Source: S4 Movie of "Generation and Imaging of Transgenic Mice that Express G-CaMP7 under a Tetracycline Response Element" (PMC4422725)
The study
The authors made a mouse line carrying the calcium indicator G-CaMP7 and the red protein DsRed2 under a tetracycline response element. They crossed it with a CaMKII-tTA driver line, which targets forebrain neurons, and tested whether the offspring can be used for imaging circuits in the living brain.

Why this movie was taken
It is part of the functional test of the double-transgenic mice, here in the dorsal CA1 area of the hippocampus of a 4-month-old mouse under isoflurane anaesthesia, with no stimulus given. The overlying cortex was removed and a window implanted. Two-photon time-lapse in one plane, about 145 µm below the hippocampal surface, showing CA1 pyramidal neurons. Greyscale is G-CaMP7 fluorescence (brighter when calcium rises); DsRed2, which does not respond to calcium, appears not to be shown. 400 frames, 0.43 s apart, about 172 s; clock at upper left; playback 5x real speed. Field 169 x 169 µm (256 x 256 pixels); no scale bar.

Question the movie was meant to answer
Does G-CaMP7 fluorescence change over time in these cells without stimulation, and if so in which cells, when, and with what relation between cells?

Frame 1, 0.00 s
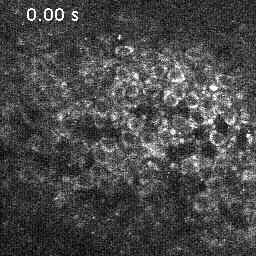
CA1 pyramidal neurons lie here with their cell bodies packed into a thin layer, which the imaging plane crosses. In these mice the CaMKII promoter drives tTA in forebrain excitatory neurons, and tTA switches on G-CaMP7. When a pyramidal cell fires, voltage-gated channels admit calcium, which binds the sensor's calmodulin domain and brightens it; pumps and buffers then clear the calcium. In other work, CA1 cells often fire in bursts, which give larger calcium rises than single spikes. With one frame every 0.43 s, the movie can reveal such rises but not individual spikes. It asks whether they occur without a stimulus, under isoflurane, which generally dampens firing, and whether cells share them.

At this moment many somata appear as rings about 10 µm across: the sensor fills the cytoplasm and is largely kept out of the nucleus, as expected of healthy expressing cells. Few, if any, somata stand out as strongly active, so most are probably near resting calcium. Brightness differs between cells, but one frame cannot separate calcium from expression level or depth. Small bright spots between rings may be dendrites cut across or the edges of somata; dark gaps may be vessels or non-expressing cells.

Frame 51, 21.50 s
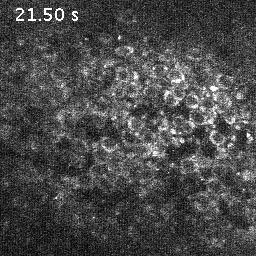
A few CA1 pyramidal cells already show brief spontaneous calcium rises, while most stay quiet over these 21 s. At 8.60 s the flattened soma at the edge of the cell layer brightens by about a third within one frame and is nearly back to baseline 0.9 s later. At 10.32 s a small spot far across the field flickers up. At 17.63 s a compact spot about 6 µm across, lying between somata inside the layer, more than doubles in brightness and halves in the next frame, as a triangular soma nearby and then the edge soma rise weakly. The neighbours of each site keep their brightness, so calcium entering during one or a few spikes is likelier than movement. The compact sites are too small for whole somata and are probably dendrites or grazed cells.

Most somata keep dark nuclei and steady brightness. Isoflurane probably contributes by damping excitation, but G-CaMP7 can also miss sparse single spikes, so quiet does not mean silent. Other rings sharpen and blur slightly about every 1.2 s, as expected from breathing.

Other bright spots among the somata persist throughout, so they more likely reflect abundant sensor or lastingly raised calcium than firing.

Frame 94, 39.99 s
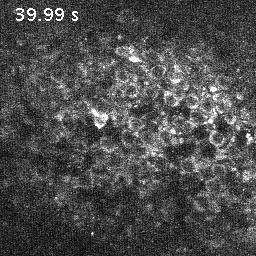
Several CA1 pyramidal cells fire in this interval, one of them strongly twice. At 25.37 s a triangular soma that had barely stood out roughly doubles in brightness within one frame, together with a process that is probably its proximal dendrite, while a patch deeper in the layer and the edge soma rise weakly. From 32 s single sites take turns: a compact spot beyond the dense layer at 32.25 s, the spot inside the layer again at 35.69 s, a patch beside the edge soma at 36.55 s and the edge soma itself at 37.41 s. Since patch and edge soma brighten at different times, they probably belong to different cells. At 39.99 s the triangular soma and the patch, about 45 µm apart, light up in the same frame.

Neighbours keep their shape and brightness, so movement cannot explain these rises. Bursts are the likeliest cause of the large ones: calcium entering soma and dendrite together would light both.

Cells between the active sites do not light in turn, which argues against a spreading wave. A shared input, such as from CA3, could reach the two cells at 40 s, but one tight coincidence could be chance.

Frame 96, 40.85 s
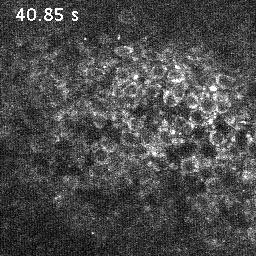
Both active sites are losing their calcium signal, so the firing that lit them was probably brief. The triangular soma keeps about 30% of its rise by 40.42 s and about 10% by 40.85 s, when it barely stands out from its neighbours. Its process, probably the dendrite, fades at least as early, as expected if a thin process, with more membrane per volume, extrudes calcium faster. The patch beside the edge soma falls to half and then almost to baseline over the same two frames, while the compact spot deeper in the layer stays bright, which fits a transient against a lasting source.

Pumps and buffers removing calcium, with the sensor then releasing it, would explain the fall. The same cell faded just as fast after 25.37 s, so this decay probably belongs to the cell and sensor and owes little to movement. In other work isoflurane strongly shortens CA1 calcium transients (PMC8016109), which may contribute. The shared fading keeps a common input possible but does not prove it.

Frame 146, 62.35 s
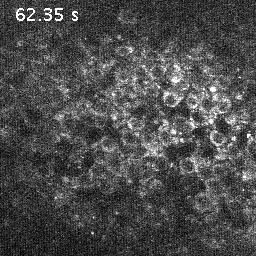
The triangular CA1 cell fires twice more while the other cells stay mostly quiet. At 48.59 s and again at 56.76 s its soma brightens by about 70% within one frame, with its process, and each rise is almost gone 0.9 s later. Both are smaller than its rise at 40 s, so they probably reflect fewer spikes. Nothing else rises comparably with it, which favours this cell's own excitability or strong input. With 40 s, its large rises come about 8 to 9 s apart, perhaps a slow rhythm in its drive.

The clearest rings, such as the neighbouring somata in the brighter part of the layer, keep dark nuclei and similar brightness, so probably little calcium is entering; isoflurane may hold most cells below threshold.

Tissue movement explains some weaker flicker. A small bright spot is clear at 40.85 s, weak at 44.29 s, clear again at 48.16 s and then weak. A small depth shift with breathing would do this, as other rings also sharpen and blur about every 1.2 s; so apparently persistent compact spots can come and go without firing.

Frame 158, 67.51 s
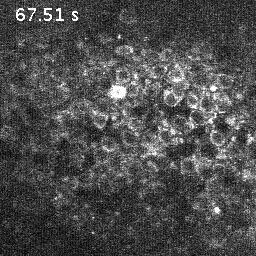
A CA1 pyramidal cell has very probably fired a strong burst, and it does not act alone. Its soma cannot be told from its surroundings at 67.08 s, yet one frame later, at 67.51 s, it is the brightest in the field and lit almost throughout, while most adjacent rings barely change. Movement could not do that. Such a jump within 0.43 s fits calcium rushing in through voltage-gated channels over several spikes. The dark nucleus is nearly lost, probably because the display saturates or the plane grazes the cell; calcium entering the nucleus is possible but not shown.

The triangular soma about 20 µm away begins a smaller rise at 67.08 s and is about 30% brighter by 67.51 s; a rise held over successive frames fits calcium better than breathing movement. A small site at the far side of the field flashes at 67.08 s, and the compact spot about 100 µm from the burst cell, active at 32.25 s, lights up with it at 67.51 s.

Several distant sites active within half a second, with most cells between quiet, suggest a brief shared input reaching few cells, perhaps from CA3, rather than a spreading wave. The episode comes about 11 s after the triangular cell's last rise.

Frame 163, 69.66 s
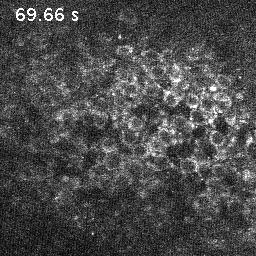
The bursting CA1 cell clears its calcium within about 1.3 s as other sites take brief turns, so activity here is clustered in time rather than strictly simultaneous. By 67.94 s the burst cell is a bright ring around a dark nucleus, by 68.37 s a faint remnant, and then it merges with its neighbours. The nucleus reappears so soon that display saturation probably explains its earlier filled look, since nuclear calcium usually clears slowly. The distant compact spot has lost about half its rise by 67.94 s and almost all by 68.37 s. The triangular soma peaks modestly at 67.94 s and then fades.

A patch about 50 µm from the burst cell flares at 67.94 s, probably a soma or dendrite partly in the plane. A small spot follows at 68.37 s, more than doubling in brightness, and an already visible patch peaks weakly at 68.80 s. This order jumps across the layer, which argues against a spreading wave; a network-wide rise in excitation lasting one to two seconds is my guess. By 69.66 s the cells are quiet again.

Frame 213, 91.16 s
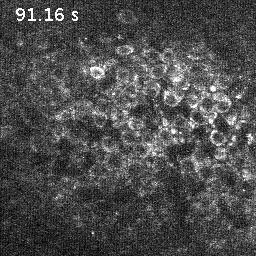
Activity returns in short episodes about 10 s apart, two of them led by the triangular CA1 cell. After a small site beside the edge soma flickers at 70.52 s, the triangular soma becomes a clear bright ring at 76.97 s and stays raised for about a second. A patch about 60 µm from it brightens by a similar fraction in the same frame, so that rise has a partner. At 81.27 s the triangular cell fires again and more strongly, nearly doubling in brightness with its process, while a soma about 30 µm away shows only a weak rise.

By 91.16 s that second soma is among the brightest in the field, from baseline one frame earlier, and most of its rise is gone by the next frame after the peak elsewhere in the movie's events, a pace that fits a brief burst. Its nucleus stays darker than its rim, so the rise is mainly in cytoplasmic calcium. Adjacent cells barely change, so a depth shift is unlikely to explain it. No other soma rises with it.

This mixture, with some rises shared within a frame and one alone, fits a common slow drive that recruits different cells each time, although each cell's own inputs could also matter.

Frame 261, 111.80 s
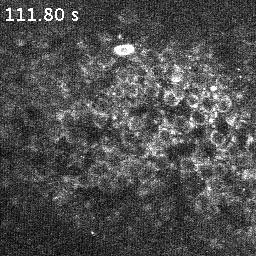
A CA1 pyramidal cell at the edge of the layer has very probably fired a strong burst, one of the brightest events so far, as the last of three cells within a second. At 110.94 s the patch deeper in the layer that flared at 67.94 s brightens by about three quarters, at 111.37 s the triangular soma by half, and at 111.80 s the edge soma nearly doubles, its cytoplasm intensely bright around a small grey nucleus. Several closely spaced spikes, each admitting calcium, would explain this. It was steady from 94 s until that frame and neighbouring rings barely change, so movement cannot account for it. The nucleus probably looks smaller because the bright cytoplasm saturates the display and spills over it.

An earlier episode at about 101 s lit a soma between two dark gaps moderately, together with the compact spot beyond the dense layer. The soma bright at 91.16 s, about 23 µm from the edge soma, loses most of its rise within 0.43 s, as expected of a transient.

Episodes near 91, 101 and 111 s suggest a slow rhythm of about 10 s that recruits different cells. The three cells at 111 s lie about 50 to 75 µm apart, with those between quiet, which argues against a spreading wave.

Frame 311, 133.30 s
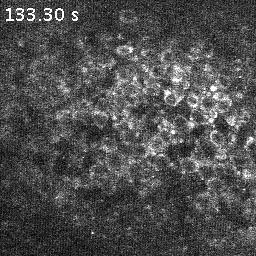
CA1 cells fire in two more clusters, about 10 s apart, and the edge soma fires a second burst. Its first rise falls to about a quarter by 112.66 s and near baseline by 113.09 s, so it was a transient and not lasting calcium overload; two small sites flash at 112.23 s as it fades.

The next cluster starts with weak rises in the triangular soma at 120.83 s and the edge soma about a second later. At 122.55 s the soma between two dark gaps, about 85 µm from the edge soma and active at 101 s, becomes the brightest in the field with its nucleus still darker, and less than half the rise remains a frame later. At 123.84 s another soma and the deeper patch brighten by about half. At 132.01 s the triangular soma and a large soma about 50 µm from it light together, and at 132.44 s the edge soma flares almost as strongly as at 111.80 s. By 133.30 s these have nearly cleared.

Neighbours hardly change, so calcium entry during spikes explains this better than movement. Episodes near 101, 111, 122 and 132 s strengthen the case for a slow shared rhythm. In other work CA1 firing and calcium under isoflurane fluctuate at 0.1 to 0.2 Hz (PMC8016109), so the anaesthetised network probably sets this pace.

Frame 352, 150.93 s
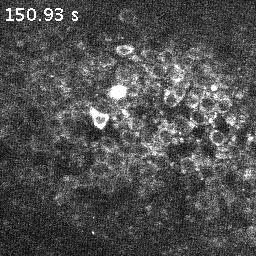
CA1 cells fire in two clusters, at 140 to 141 s and again from 150 s, the second led by very strong bursts. At 140.18 s the soma that burst at 67.51 s brightens together with the triangular soma, and it peaks at 140.61 s. A small soma beyond the layer's edge follows at 141.04 s, doubling in brightness, and the large deeper soma rises weakly at 141.47 s.

After about 8 s of quiet the same pair, about 22 µm apart, is active again. Both show small rises at 150.07 s. At 150.50 s one soma is lit throughout as the edge soma brightens by about 60%. At 150.93 s the triangular soma more than doubles, its brilliant rim tapering into the probable proximal dendrite, so calcium has risen in both soma and dendrite. The filled soma stays near its peak for two frames, which suggests a longer burst; its filled look is probably display saturation, though nuclear calcium entry is possible.

Most surrounding rings hardly change, which rules out movement as the main cause. Cells thus join within about a second, in an order that does not sweep across the layer. A brief shared drive, returning about every 10 s and recruiting the same cells repeatedly, is the likeliest explanation.

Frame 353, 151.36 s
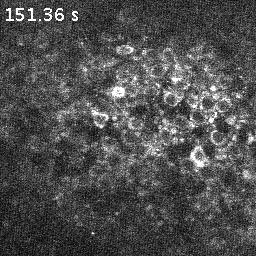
A third strongly bursting CA1 pyramidal cell joins just as the first two begin to clear their calcium, so this is a staggered cluster like the one at 67 to 69 s. Its soma, about 70 µm from both, was lost between two dark gaps at 150.93 s and is now a thick, bright ring around a darker nucleus. A rise this large within one frame fits calcium entry during several spikes. By position it is the cell that fired at 122.55 s and, more weakly, at 101 s, so it is repeatedly active.

The triangular cell has faded to a moderate rim, its process dimming with it, while the filled soma stays bright but now shows a small grey centre. Display saturation therefore probably explains much of its earlier filled look. The edge soma keeps fading from its peak at 150.50 s, as expected of a transient.

Cells between these sites do not light up in turn, which argues against a spreading wave. A brief rise in shared excitation, reaching cells at slightly different times, is plausible, especially as such clusters recur about every 10 s.

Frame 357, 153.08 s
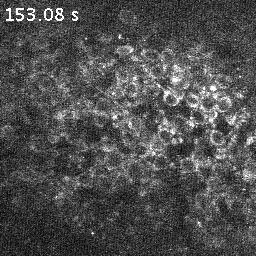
The three strongly active CA1 cells clear their calcium and none fires again, so the cluster ends as a brief episode. The filled soma drops to a moderate ring around a dark nucleus by 151.79 s and merges with its neighbours by 152.22 s; the triangular cell, which began fading earlier, is only a faint rim at 151.79 s. The third cell, brilliant at 151.36 s, keeps about a third of its rise one frame later. Pumps and buffers removing calcium, and the sensor releasing it, would explain these falls. The third cell fell nearly as fast after its 122.55 s burst, so this pace probably belongs to the cell and its sensor more than to a depth shift.

The episode has late, small additions. The edge soma shows a slight second rise at 152.22 s before settling. At 153.08 s a spot about 5 µm across, beyond the dense layer and about 45 µm from the third cell, doubles in brightness; it is probably a dendrite or a cell barely in the plane. The active cells' near neighbours stay quiet, which favours a short-lived shared input over activity that sustains itself by recruiting neighbours.

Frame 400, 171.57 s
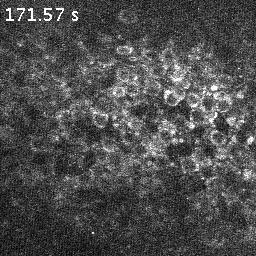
The CA1 cells fire in two more clusters, again about 10 s apart. At 160.39 s the soma lit throughout at 150.50 s bursts again. The triangular soma brightens at 161.25 s and peaks at 161.68 s, together with a soma close to the first that was active at 123.84 s. At 162.54 s the edge soma brightens by about 40% around a grey nucleus, and at 163.40 s a small site elsewhere in the layer peaks. At 170.71 s the first soma bursts once more, with a small site at the far side of the field. By 171.57 s it has faded to a modest ring, so its clearer outline there is the tail of a burst, while the triangular soma, about 22 µm away, shows a small new rise.

Neighbouring rings barely change, so movement cannot explain these events. The same cells take part repeatedly, which fits greater excitability or stronger input, while their order across the layer shows no spreading wave.

The movie thus supports brief spontaneous calcium rises in a minority of cells, clustered about every 10 s; a shared slow drive under isoflurane is likely but not recorded directly.

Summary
Most CA1 pyramidal cells under isoflurane stay quiet, but a minority repeatedly show brief calcium rises, probably from single bursts of spikes. Each burst would admit calcium through voltage-gated channels. The calcium binds G-CaMP7 and brightens the cytoplasm around a darker nucleus, then pumps and buffers clear it; typically less than half of a large rise remains 0.43 s after its peak, and little after about 1.3 s. Weak rises begin at 8.60 s. A triangular soma and its process fire strongly at 25.37, 39.99, 48.59, 56.76 and 81.27 s. Another soma bursts at 67.51 s with scattered sites until about 69 s, and one fires alone at 91.16 s. From 101 s, small groups of cells are active near 101, 111, 122, 132, 140, 150, 161 and 171 s. The strongest cluster, at 150 to 153 s, includes four somata, with very bright bursts in three. The edge soma flares at 111.80, 132.44, 150.50 and 162.54 s.

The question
The movie answers yes: G-CaMP7 fluorescence changes without a stimulus, at about 30 sites, including several clear somata and some compact spots that are probably dendrites or grazed cells. Large rises appear within a frame or two while neighbours barely change. Breathing causes only small flicker about every 1.2 s, unrelated to the activity. Most clear resting rings show no convincing rise. Active cells are related in time: their events cluster within one to three seconds, more than independently timed sites would, and clusters recur about every 10 s, most regularly in the second half. Within a cluster cells join in varying order, with no spreading wave. Some rises are solitary, as at 91.16 s. The movie does not show what drives the clusters, and spikes are inferred, not recorded.

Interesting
1. The activity has a slow rhythm of about 0.1 Hz. In other work isoflurane produces CA1 field-potential, spiking and calcium fluctuations at 0.1 to 0.2 Hz (PMC8016109), so an anaesthetic-paced network state probably times these bursts. I am fairly confident of the rhythm, less of its cause, because about 18 episodes are few. Local field recording with imaging, at several isoflurane doses and awake, would test it.

2. A few cells take part again and again: the triangular soma in most episodes, the edge soma in many, the soma that first burst at 67.51 s in each of the last four, and the soma between dark gaps at 101, 122.55 and 151.36 s. They may be more excitable or receive stronger input, for example from CA3. Targeted patch recording and CA3 silencing could separate these.

3. Several of the brightest bursts arise in somata barely visible beforehand, while several clear resting rings stay steady. Bright cells may hold more sensor, which buffers calcium, or may simply be less active. My confidence is low, because depth also affects brightness. Comparing DsRed2 brightness with transient size and with electrically evoked spikes would separate expression from activity.

